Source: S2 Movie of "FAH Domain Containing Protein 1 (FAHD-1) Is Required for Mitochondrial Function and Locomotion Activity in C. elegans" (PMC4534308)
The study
The authors identify the worm homolog of human FAHD1, a mitochondrial enzyme that decarboxylates oxaloacetate, and study a deletion mutant, fahd-1(tm5005), next to wild-type worms, using tests of reproduction, movement, mitochondrial function and lifespan.

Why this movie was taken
It is the wild-type half of a pair of locomotion recordings; the other movie shows the mutant. The file order and caption give this one as wild type (N2); no label in the frames confirms it. A worm was placed on an NGM agar plate without bacteria and filmed at 20°C with transmitted light. There is no fluorescent marker; colours come from the optics and lighting. Single panel, no printed clock or scale bar. The worm's age is not stated for the movie; the paper's body-bend counts used 4-day-old hermaphrodites. Frame interval and magnification are not given, and many of the file's frames are repeats.

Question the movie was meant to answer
How does a wild-type worm move on an agar surface without food, in body posture, bending and path?

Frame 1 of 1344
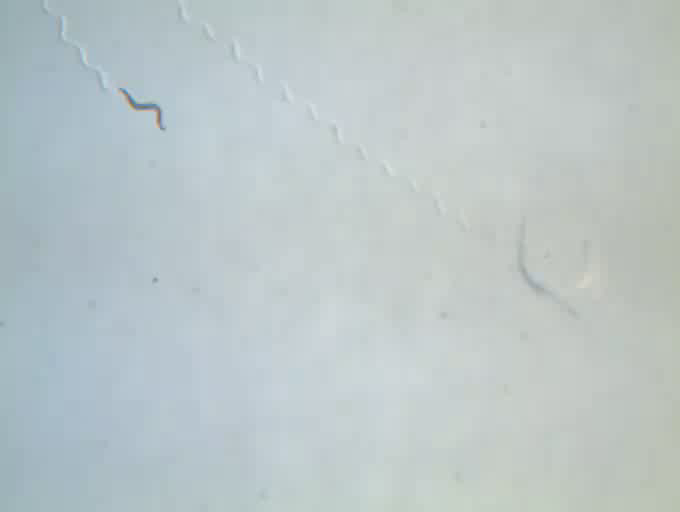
The wild-type worm is a muscular tube, crawling on its side and bending in the dorsoventral plane. From other work, cholinergic motor neurons excite body-wall muscle on one side while GABAergic neurons relax the opposite side. Proprioceptive coupling passes each bend along the body, with B-type motor neurons driving forward waves (PMC8560089) and A-type driving reversals. Internal pressure and the elastic cuticle resist muscle shortening, so contraction bends the body, and the water film presses it into the agar, where the groove limits sideways slip and turns waves into thrust. Muscle mitochondria help supply the ATP, so comparison with the fahd-1 mutant asks whether losing this oxaloacetate-handling enzyme alters the motor output. Without bacteria, worms typically search locally, then disperse in longer forward runs (PMC4358340).

Here the worm holds alternating bends of about one and a half wavelengths, each wave roughly 0.6 of a body length, the posture of an active crawling wave rather than slack or coiled paralysis. A fresh sinuous groove joins its rear end, so it has probably been crawling forward, with the head at the end away from the track. The groove's regular bends on a fairly straight course suggest a sustained run. A second, roughly parallel track records an earlier passage, by this worm or another. Speed and bending rate cannot be judged yet.

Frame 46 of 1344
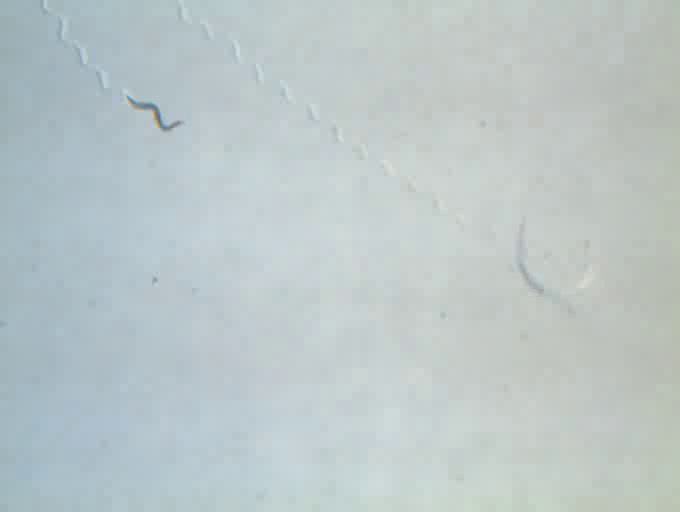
The worm is crawling forward, and its leading end has started a new bend. The muscle on one side of the head and neck now contracts while the opposite side lengthens, turning the tip steadily from its earlier heading toward the other side until it forms a hook. This supports the earlier guess that the head is the end away from the track. In other work, head circuits including SMD and RMD motor neurons help shape such bends; which side is dorsal cannot be told here.

The older bends stay nearly fixed on the agar while the body slides through them, and the tail leaves a little more groove exposed. Relative to the body, the wave therefore travels from head to tail at close to crawling speed, so little muscle work is probably lost to slip. The worm advances by only a fraction of a body length, with no reversal. The interval captures part of one bending cycle, and without a time scale it gives no rate.

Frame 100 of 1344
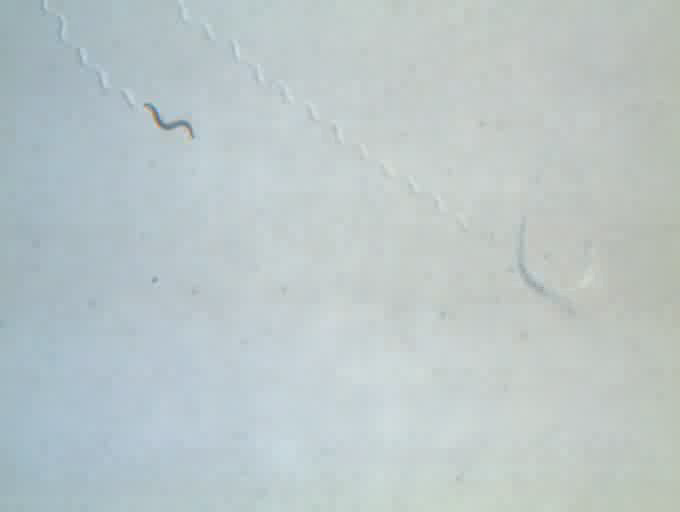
The worm has carried its forward wave through roughly half a cycle, showing the alternation of the two sides of its body-wall muscle. The head finishes the hook it had begun, then curls the opposite way, so the once-shortened side must now lengthen while the other contracts. By the end, the body is nearly the reverse of its earlier posture. In other work, this switch depends on head motor circuits and stretch feedback, with B-type motor neurons handing each bend to the segment behind.

The bend that lay just behind the head now sits near midbody, yet has hardly moved on the agar. The tail has left its own curve, adding one more kink to the groove. An advance of about a quarter of a body length per half cycle, inside its own track, fits low slip. The new bend is somewhat shallower than the hook before it, about 70° against 90° between head and neck. The two therefore do not quite cancel, and the worm's course starts to lean toward the hook's side of the older groove. No pause or reversal occurs.

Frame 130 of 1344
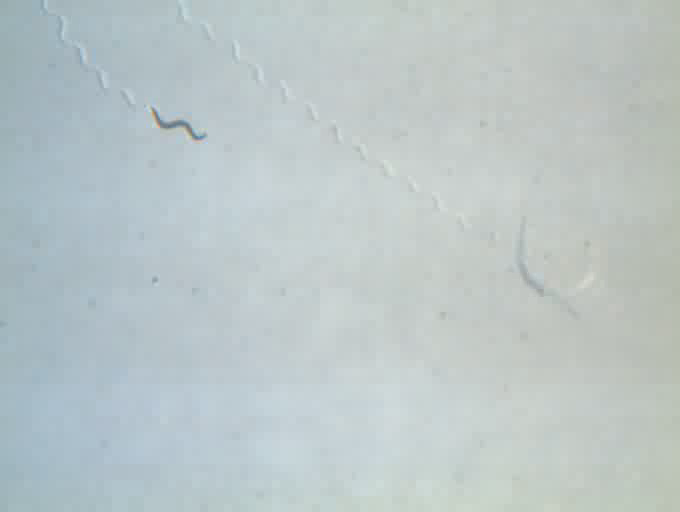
The worm's head and neck muscles switch sides again, starting the next half wave of the same forward crawl. The tip first pushes on along the bend it was making, then levels and hooks back toward the side it favoured two notes ago. The head has therefore run through about one full left-right cycle since then. In other work, stretch feedback and head motor circuits end each bend and trigger its opposite.

The two older bends stay almost where they were on the agar while the tail slides forward along the groove, so thrust still comes with little visible slip. The new head bend lies about as far ahead as the groove's kinks are spaced, suggesting a steady wavelength.

The body's axis now angles more clearly away from the older groove: the worm is veering gently. Probably the deeper bend toward one side in the last cycle is what steered it, without a reversal or sharp turn.

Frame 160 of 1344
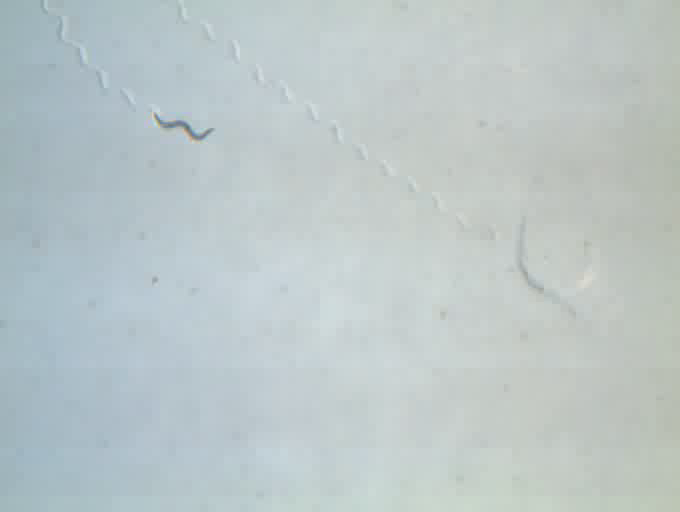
The worm deepens the head bend it had just begun, while its forward crawl continues. Muscle on the side of the hook keeps shortening in the head and neck as the tip pushes ahead. What was a small hook is now a full bend behind the head, leaving the tip pointing well across the line of travel. Most of this growth comes early, and the head changes little toward the end, perhaps because it is nearing the limit of its swing. In other work, inhibitory D-type motor neurons help relax the opposing muscle, and stretch feedback contributes to the next switch.

The older bends hold their places on the agar and the tail slips forward only slightly, adding a little groove. With no clear sideslip, the new bend gives the following segments another curve to push against. The veer noted earlier remains plausible, but the swung head exaggerates it; the opposite head bend is needed to judge the true heading.

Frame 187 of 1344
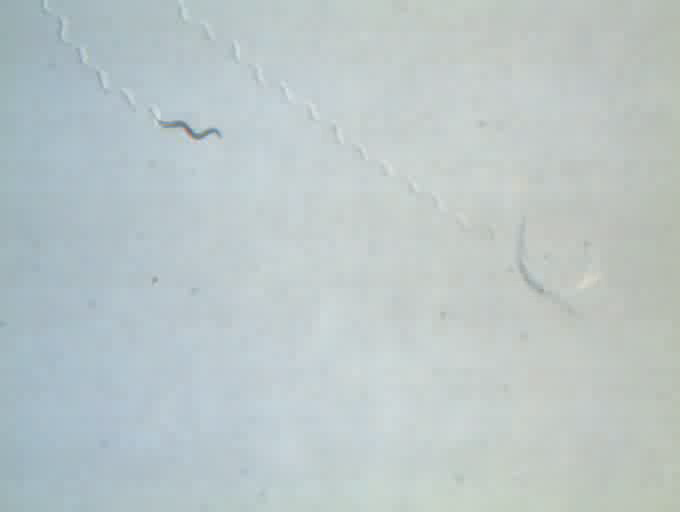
The worm's head and neck muscles reverse their bend again, so the forward wave passes from one half cycle into the next. The previous hook had indeed reached its limit: the tip pushes slightly ahead, levels, and by the end curls toward the other side. The side that was shortened at the front must now be lengthening as the opposite muscle takes over, probably triggered by head circuits sensing the stretch of the bend.

The hook left behind remains as the curve just behind the neck, and it and the midbody bend stay put on the agar. The tail meanwhile draws out of its last curve, exposing that kink of groove. The body gains only about a tenth of its length, without pause or reversal.

Although the head has begun swinging back, the body's axis still angles away from the older groove. This supports a real veer rather than just a swung head, but the opposite bend is still shallow and must fill out to confirm it.

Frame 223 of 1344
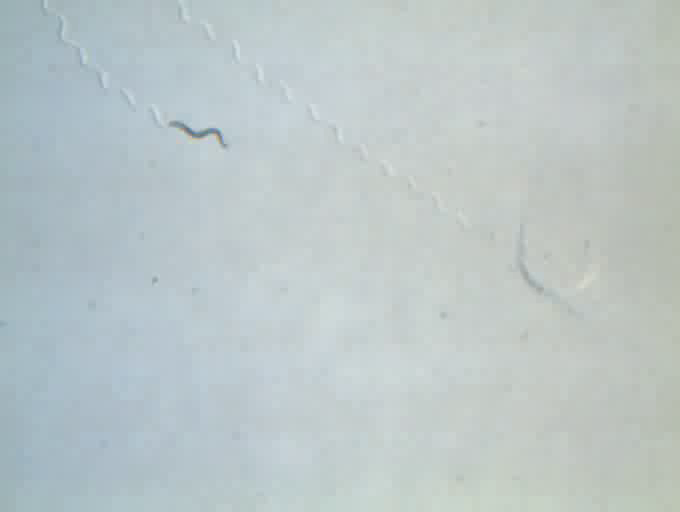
The worm completes the head bend opposite to its last hook and keeps crawling forward. Head and neck muscle on the newly active side shortens quickly, so by about mid-interval the tip points steeply across the line of travel. The head then mainly pushes ahead, easing outward by the end, probably the first relaxation before the next switch.

The previous head bend is now a firm crest behind the neck. It and the midbody bend stay nearly fixed on the agar while the tail slides forward by roughly 15% of a body length, again with little slip. The groove fades just behind the tail, probably because the lighting shows only some groove angles, not because the worm lost contact.

With the opposite bend filled out, the body axis tips partway back toward the older groove's direction. The veer therefore still looks real, but is gentler than the previous posture suggested.

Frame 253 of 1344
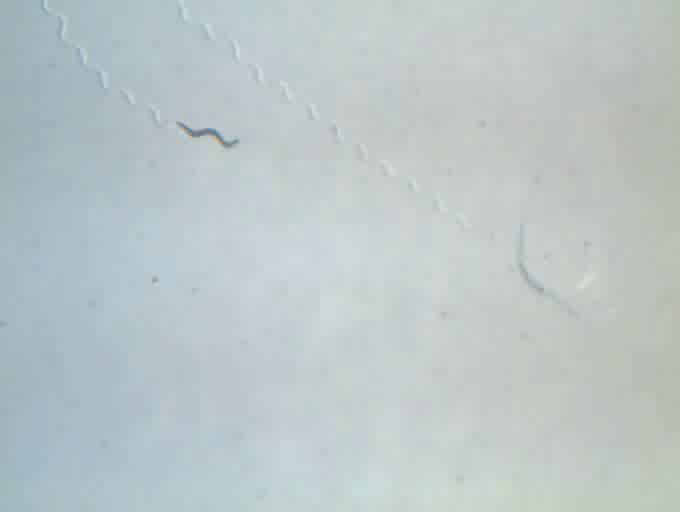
The worm's head and neck muscles switch sides once more, so the head returns to the side of its frame-160 hook and completes about another left-right cycle. The slight easing at the end of the last interval was therefore the first relaxation. The steep tip levels early, then curls progressively across the line of travel, so the muscle that had lengthened must now be shortening at the front, probably released by stretch feedback within the head circuits.

The bend just left by the head becomes a new curve behind it. The crest behind the neck and the midbody bend barely move on the agar while the tail slips out of its last curve and straightens. The worm gains only about a tenth of its length, again without a pause or reversal.

The body axis still lies well off the older groove after another full alternation, which strengthens the case for a real veer. Repeated frames prevent converting the cycle into a bending rate.

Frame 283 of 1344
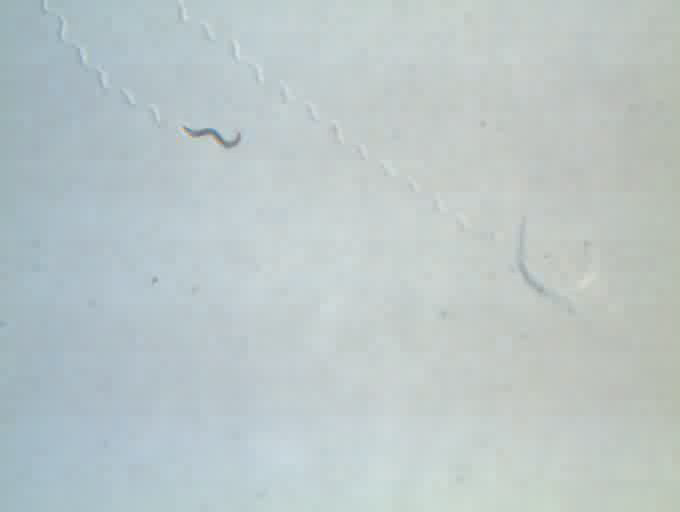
The worm deepens the head bend it had just begun, taking the same part of the cycle as at frame 160. Muscle on the hook side of the head and neck keeps shortening while the opposite side lengthens, and the tip sweeps from a shallow curl to a steep hook across the line of travel. The hook is still steepening at the end, so the switch back has not visibly started.

The curve at the base of this hook and the crest behind it stay almost fixed on the agar, while the tail slides forward by roughly a tenth of a body length. The trunk is therefore still following the path set by the head, with little slip.

This hook points toward the side to which the worm has been veering. That fits my guess of stronger head bends on that side, but a deep hook also exaggerates the turn, so the following opposite bend remains the better test.

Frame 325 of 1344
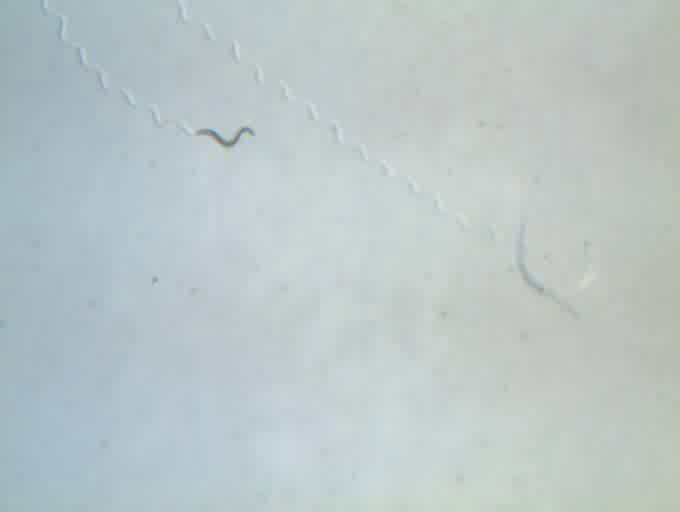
The worm's head and neck muscles reach the limit of the deep hook and then switch sides, carrying the forward wave into its next half cycle. The head first pushes on in the hooked direction, then levels and curls over toward the opposite side. The previously lengthened muscle must now be shortening at the front, while the hook's own curve passes back into the neck as a new crest.

The bend at the base of the old hook hardly moves on the agar and becomes the midbody bend. The tail slides forward by about a fifth of a body length, exposing another kink of groove, so the segments still follow the head's path with little slip and no reversal.

The worm's axis stays well off the older groove even as the head swings back, and its newest kinks curve gradually toward that axis. This is stronger evidence for a real, gentle veer than head posture alone. A small bias in head bending remains the probable cause, though the opposite bend is still shallow.

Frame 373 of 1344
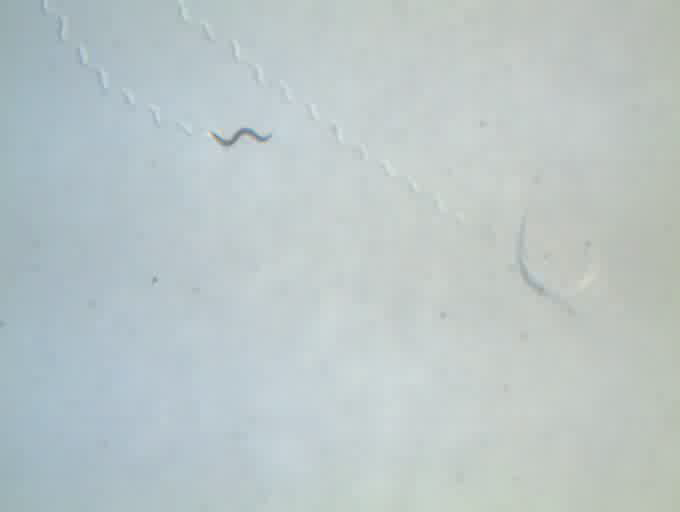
The worm completes the head bend opposite to its deep hook, then begins switching sides again, so another half wave of forward crawling passes into the body. The newly active muscle first shortens at the head and neck, turning the tip down across the line of travel. The tip then mainly pushes ahead, and by the end it levels and starts to lift back, probably as stretch feedback releases the muscle on the other side.

The old hook is now the crest ahead of midbody. It and the bend behind it stay nearly fixed on the agar while the tail slides forward by about a fifth of a body length, leaving a straighter rear end.

This is the opposite bend I was waiting for, and even with it filled out the body axis remains well off the older groove, so the gentle veer is real. The new bend also carries the head less far sideways than the preceding hook did, which fits biased head bending, although one pair of bends is limited evidence.

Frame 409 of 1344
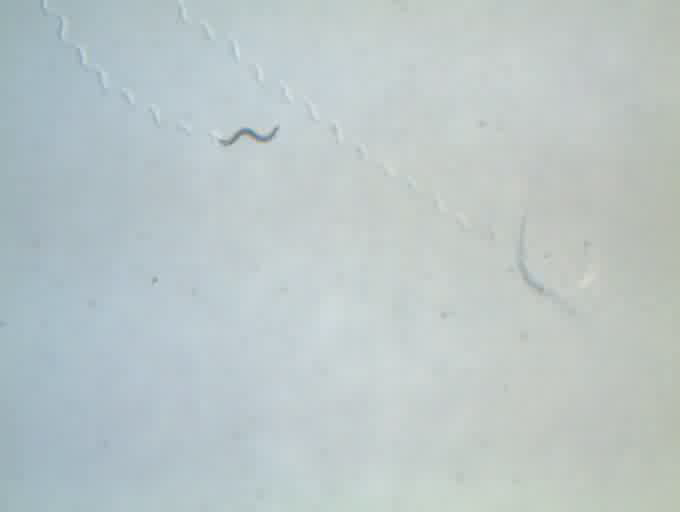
The worm carries out the side switch it had just begun, and its head returns to the side of the deep hooks at frames 160 and 283, completing another left-right cycle. Muscle on that side of the head and neck shortens progressively as the opposite side lengthens, so the tip first extends ahead and then curls steadily across the line of travel. It is still steepening at the end, so this bend has not visibly reached its limit.

The bend the head has just left becomes a firm curve behind the neck. The midbody crest barely moves on the agar while the tail slides forward by about 15% of a body length, exposing more groove, again with little slip and no reversal.

The veer is now taking the worm toward the second track, so the two paths are converging. The hook exaggerates this heading, but its return to the favoured side remains compatible with biased head bending; chemical or mechanical attraction to the track cannot be inferred.

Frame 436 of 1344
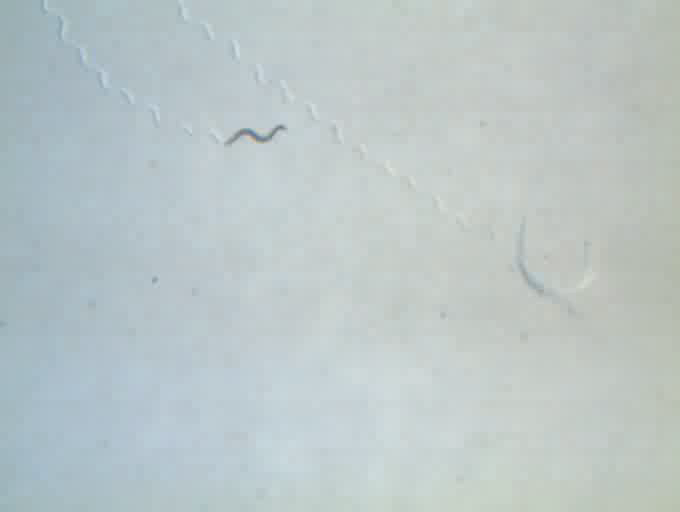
The worm's head and neck muscles reach the limit of the hook and begin switching sides again, so the forward wave enters its next half cycle. The tip first pushes ahead with the hook still raised, then levels late in the interval and just starts to curl over. The muscle that was lengthened at the front is therefore probably starting to shorten as its opponent is released, the same order of events as after the frame-283 hook.

The midbody crest and the bend behind the neck stay almost fixed on the agar. The tail slides out of its last curve and straightens, advancing by roughly a tenth of a body length, so the trunk still follows the head's path with little slip and no reversal.

The worm has moved closer to the second track without touching it. The new head bend is too shallow to show whether the head will swing away from that track as far as it swung toward it.

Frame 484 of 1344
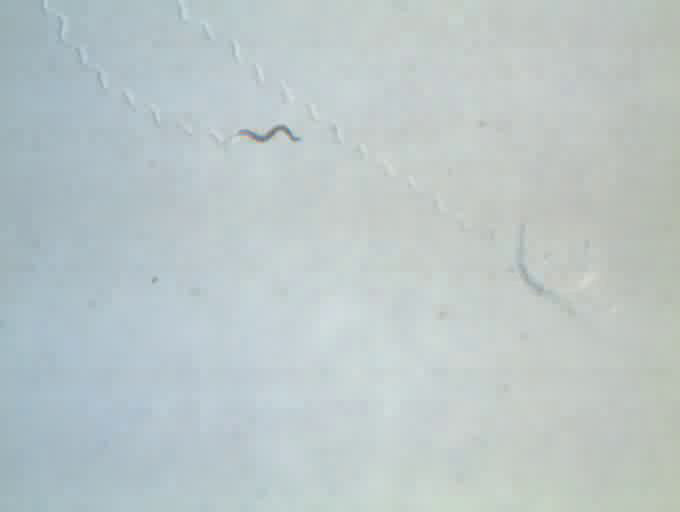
The worm completes the head bend opposite to its last hook and by the end has released it, so another half wave of forward crawling enters the body. The tip levels, then turns over steeply away from the second track as muscle on that side of the head and neck shortens. In the last part of the interval the tip swings back until it lies nearly along the line of travel, so the next switch of sides has begun at the very front.

The old hook has become a firm crest behind the neck. It and the bend at midbody hardly move on the agar while the tail slides over its own crest by about a fifth of a body length, so slip remains low and there is no reversal.

With the head swung away, its gap to the second track barely changes. The body axis nevertheless still converges with that track. This bend is at least as deep as the hook before it, so the pair gives no support for a steering bias. The veer seems to have paused, with the worm now holding a nearly straight course toward the track.

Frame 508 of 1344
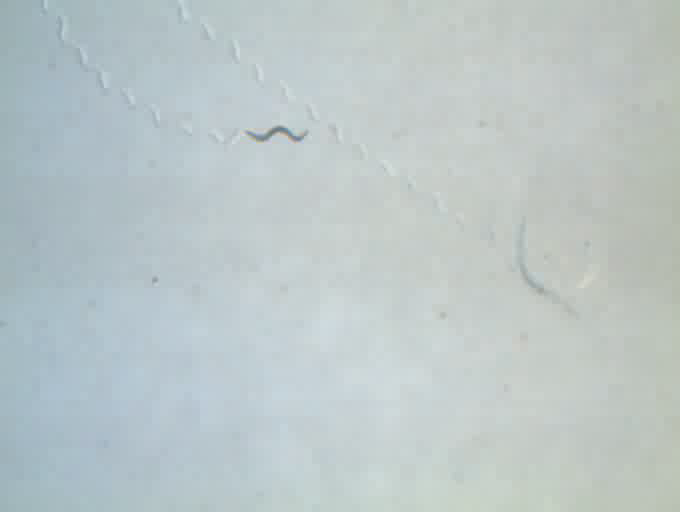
The worm completes the switch of its head and neck muscles back to the favoured side, carrying on the release seen at the end of the last interval. The tip, already level, curls up toward the second track by the end. The muscle on that side must now be shortening at the front while its opponent lengthens, probably as stretch feedback releases the previous head bend.

That bend stays behind as a shallow curve at the neck. The crest behind it and the next bend toward the tail hardly move on the agar, while the tail slips off its own crest and leaves a fresh kink of groove. The advance is about a tenth of a body length, again with little slip and no reversal.

The switch narrows the gap to the second track to roughly a quarter of a body length, still without contact. The new head bend is not yet deep enough to test the steering bias again.

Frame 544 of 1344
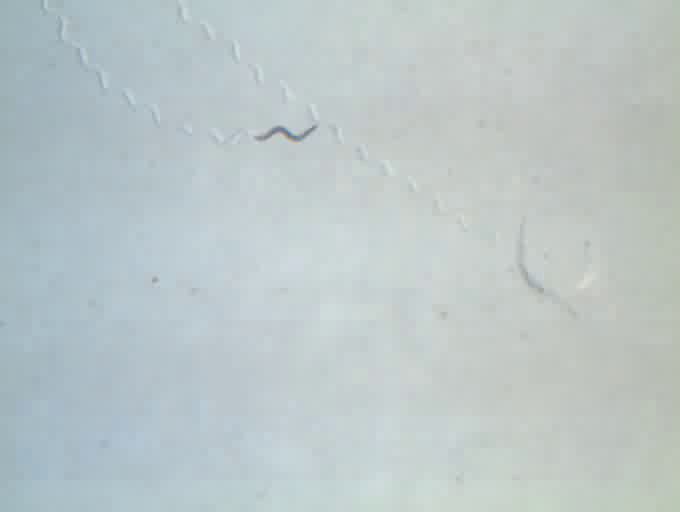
The worm passes its bend toward the favoured side from the head into the neck, and this carries its nose to the edge of the second track. The tip was already raised at the start and keeps nearly the same slope. Behind it the neck rises to match, so the short curl becomes a long, straight slope across the line of travel. Muscle at the very front is therefore probably relaxing while the shortening moves back. The tip has not yet turned over, but the head no longer deepens its bend.

The previous head bend is now a firm trough behind the neck. It and the crest near midbody hardly move on the agar, while the tail slides down into its last curve and exposes more groove. The advance is about 15% of a body length, again with little slip.

The tip now lies beside a kink of the old groove, perhaps touching it. The worm shows no pause, recoil or reversal, so nothing yet suggests that nose touch neurons have triggered avoidance. Whether it crosses the groove or is guided along it depends on the next bends.

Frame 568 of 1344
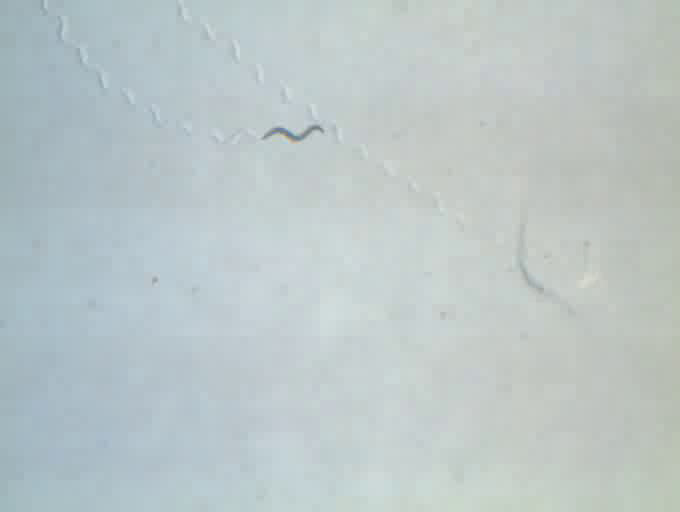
The worm's head and neck muscles reach the limit of the bend toward the favoured side and switch over, starting the next half wave of the same forward crawl. The raised tip first pushes on a little, then levels and by the end curls over. Muscle on the opposite side is therefore probably shortening at the front, as after earlier hooks.

The trough behind the neck and the crest behind it hardly move on the agar, while the tail slides forward by about a tenth of a body length, so slip stays low.

The nose now lies between two kinks of the second track, on or very near its line, and the worm neither pauses nor recoils. This strengthens the reading that the old groove does not trigger avoidance. The head turns roughly along that groove, but the switch comes at its usual point in the bending cycle, so guidance by the groove cannot yet be separated from the ordinary rhythm.

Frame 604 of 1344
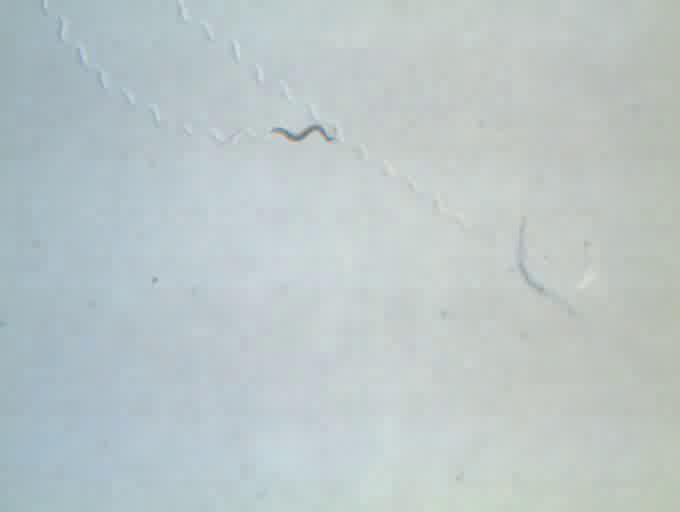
The worm completes the head bend away from its favoured side, adding another half wave to the same forward crawl. Muscle on the newly active side of the head and neck shortens progressively, turning the slightly curled tip steeply across the line of travel. By the end the very tip has flattened again, the first relaxation before the next switch.

The last hook is now a firm crest behind the neck. It and the midbody trough hardly move on the agar, while the tail slides over its own crest by roughly 15 to 20% of a body length, so slip remains low.

The head now lies close alongside a kink of the second track, nearly parallel to it, and has not clearly crossed. There is still no recoil or reversal. This alignment would fit guidance by the groove, but earlier head bends in this direction were similarly steep away from any track, so the ordinary rhythm explains it equally well.

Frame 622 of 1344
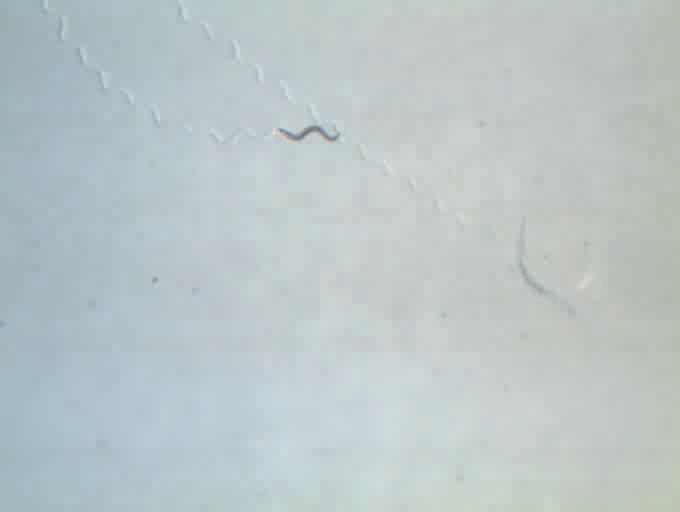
The worm's head and neck muscles switch back toward the favoured side, continuing the relaxation seen at the end of the last interval. The already flattened tip hooks upward across its previous slope. Muscle on the favoured side is probably shortening at the front as stretch feedback ends the old bend, which remains as a new trough at the neck.

The crest behind the neck and the next trough hardly move on the agar, while the tail slides off its crest by about a tenth of a body length. The forward wave therefore continues with little slip and no pause or reversal.

The nose now lies on the second track, over the kink it had been running beside, so the worm is starting to cross. Rather than continuing along the old groove, the head turns out of line with it at the usual point in its cycle. This weakens the guidance idea and favours the ordinary rhythm, although the body has still to pass over.

